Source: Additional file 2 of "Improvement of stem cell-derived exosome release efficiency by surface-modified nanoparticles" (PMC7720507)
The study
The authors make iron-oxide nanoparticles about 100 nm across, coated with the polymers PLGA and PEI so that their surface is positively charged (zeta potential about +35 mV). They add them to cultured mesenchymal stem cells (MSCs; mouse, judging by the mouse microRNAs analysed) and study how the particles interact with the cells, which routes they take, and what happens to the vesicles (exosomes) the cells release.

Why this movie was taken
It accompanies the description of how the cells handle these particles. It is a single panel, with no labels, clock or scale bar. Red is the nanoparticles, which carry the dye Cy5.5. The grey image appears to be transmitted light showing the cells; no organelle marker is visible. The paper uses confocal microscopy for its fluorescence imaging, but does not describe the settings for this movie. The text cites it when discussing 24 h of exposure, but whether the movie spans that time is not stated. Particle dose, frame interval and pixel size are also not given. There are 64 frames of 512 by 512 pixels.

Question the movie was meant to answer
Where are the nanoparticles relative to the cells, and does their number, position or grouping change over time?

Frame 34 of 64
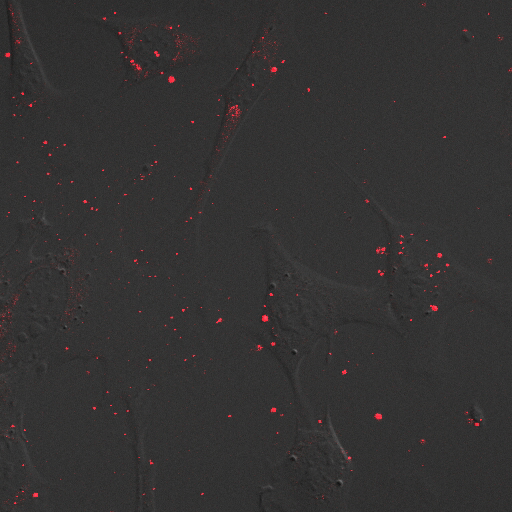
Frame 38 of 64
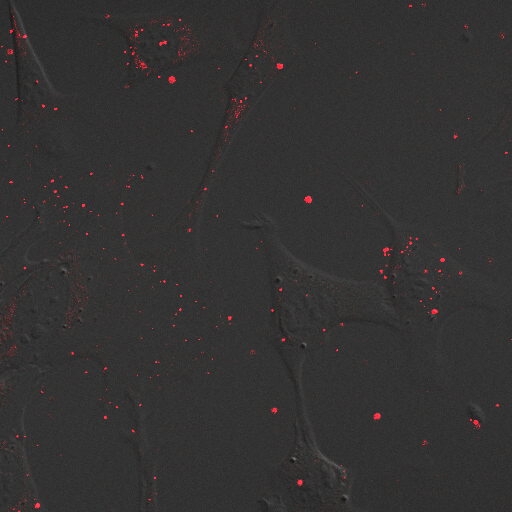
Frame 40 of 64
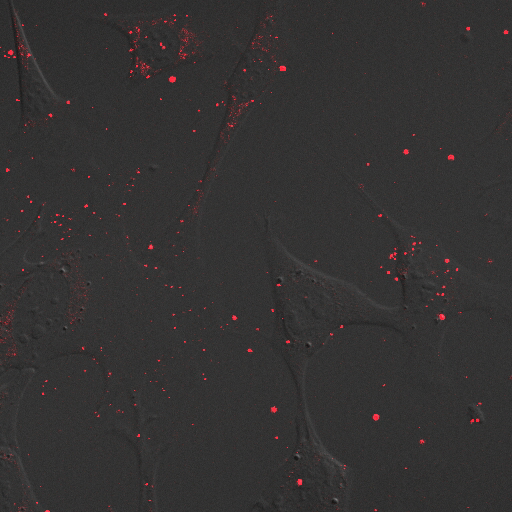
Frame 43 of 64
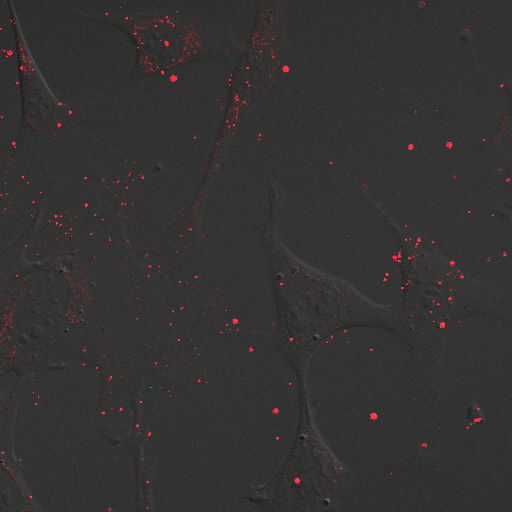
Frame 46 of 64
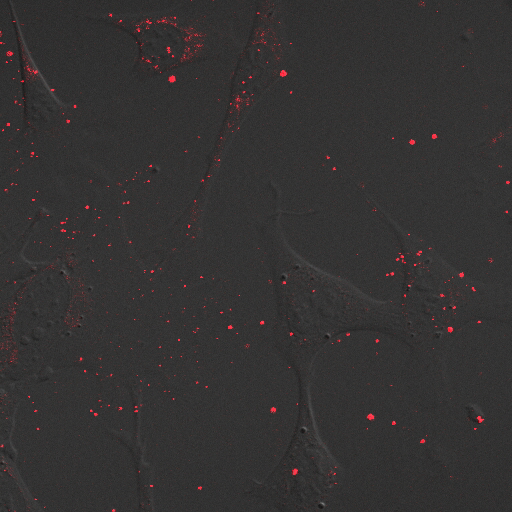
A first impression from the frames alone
A droplet reverses course and travels back up the tail toward the central cell, while the captured particle aggregate stays behind. Frames: a round refractile droplet moves away from the central cell with the separating granular cell until about frames 34-38. It then reverses and moves steadily up the tail, ending near the tail's root, while the tail fills out into a broad column. The bright aggregate over the same cell wavers but ends almost where it was captured. The notes read the droplet's shift as possible stretching, but it continues for more than 25 frames. Inference: separation is partly undone and cytoplasm flows back into the tail. If the two cells are joined by a cytoplasmic bridge, for example incompletely separated daughters or a thick tunnelling connection, this could be a route for organelles or cargo between cells. The aggregate's different behaviour suggests it is held at the surface or substrate and not in the same cytoplasm. Continuity across the root is not shown.

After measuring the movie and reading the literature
Retreating cell turns back along its tail
In one pair of stem cells, a droplet inside a cell that was pulling away turns round and moves back towards the neighbour, most simply because the cell sends a new extension back the way it came; nothing is seen to cross between the cells, but this was not tested with a dye.

This is one droplet in one pair of cells in the paper's only movie. What would settle its meaning, a cytosolic dye or a membrane stain at the tail root, was not recorded, so continuity between the cells and the cause of the reversal are untested.

The movement is real. The droplet turns at y about 460 (frames 36-39) and rises to 373-374 by frames 61-64, about 86 px, while an extracellular red spot stays within 406-414. The kymograph track is unbroken over the claimed frames. It pauses three times, so it is not fully steady. The tail broadens, and the bright aggregate ends where it began after wandering 11 px.

The simplest reading is cell motility. At the start the granular cell touches the right-hand cell and lies across a lamella that the central cell already has; no division is seen. It slides off and its crisp rear edge recedes beside a thin taper of the central cell. From about frame 40 it extends again from that old rear. The droplet moves most, the upper cell body 6-15 px in the same direction, and a second droplet moves the other way. Texture behind the droplet moves as fast as it does, even with droplet windows removed. Measurements low in the cell body disagree, so elongation at both ends is less secure than extension towards the neighbour. Motor transport could add to it.

Evidence on a bridge is indirect. In frames 54-64 a bright internal edge runs along the column in 11 of 11 frames, with a second edge beside it in 7 of 11, against 1 of 18 earlier frames. This fits two overlapping processes but could be a fold. The droplet stops short of the root. My flow test at the root is not decisive: static edges match there even in shuffled frames. So 'separation partly undone' is fair; flow into the neighbour is neither shown nor excluded.

The aggregate's different path does not place it outside the cytoplasm, because mid-body contents also move little.

The paper's text, Figs 2, 4, 5 and 6 and the supplement text do not report this; the Figure S7 picture could not be opened. The supplement gives 2 h for the movie, the main text cites it for 24 h. The nearest paper opened, PMC7463699, describes protrusion restarting at the old trailing edge in FAK-depleted fibroblasts. What remains is a single MSC example beside a neighbour, of low interest.

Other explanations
1. Cytoplasmic bridge or thick tunnelling connection with flow towards the central cell (about 7%). For: continuous-looking outline; droplet moves to the root; my root flow test cannot exclude it. Against: separate edges at f26-34, internal edge at f54-64, droplet stops at y about 374 for 4 frames.
2. Incompletely separated daughters (about 2%). Against: no division in 64 frames, and the cell starts attached to another cell. A division before frame 1 is not excluded.
3. Motor-driven droplet transport as the main cause, in a tail that does not itself extend (about 13%). For: the droplet moves far more than the cell body, in steps. Against: neighbouring texture moves equally fast behind it and the tail widens. It may contribute to the main explanation.
4. Drift or track swap as the source of the reversal (under 1% for f34-64): fixed spot, unbroken kymograph.
Remainder (about 2%): unforeseen.
Aggregate: 'held at surface or substrate' is not established. It wanders 11 px, so it is probably attached to the cell rather than the substrate; inside or outside the cell cannot be told.

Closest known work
PMC7463699 (opened) is nearest: in Rat2 fibroblasts depleted of FAK, some cells fail to retract the tail, halt the front and start a protruding region at the original trailing edge, elongating further. Same: protrusion reverses to the old rear and the cell elongates. Differs: knockdown, no neighbour, rear not retracted first, no droplet as tracer. What is left as new: one untreated-for-FAK MSC doing so beside a neighbour, with a droplet carried along.
PMC4761371 (opened; contact inhibition of locomotion): lamellae overlap, adhere, repolarise and separate. Differs: here the cell returns towards the contact.
PMC11218273 (opened; MSC-to-MSC tunnelling tubes and mitochondrial donation). Differs: bright-field and SEM images of thin tubes, no reversal or broad column in the passages read.
PMC11094012 (organelle positioning) and PMC2518865 (particles on retraction fibres): search hits only, not opened.

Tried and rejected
Automatic droplet tracks before f32: swapped. Debris as drift control: failed. D3 after f49: out of field. Automatic tail width: no clean value. Root flow profile as proof of no through-flow: downgraded after droplet masking and the shuffled control. Background window: almost no matches. Daughter cells within the movie: rejected. Aggregate fixed to the substrate: weakened.

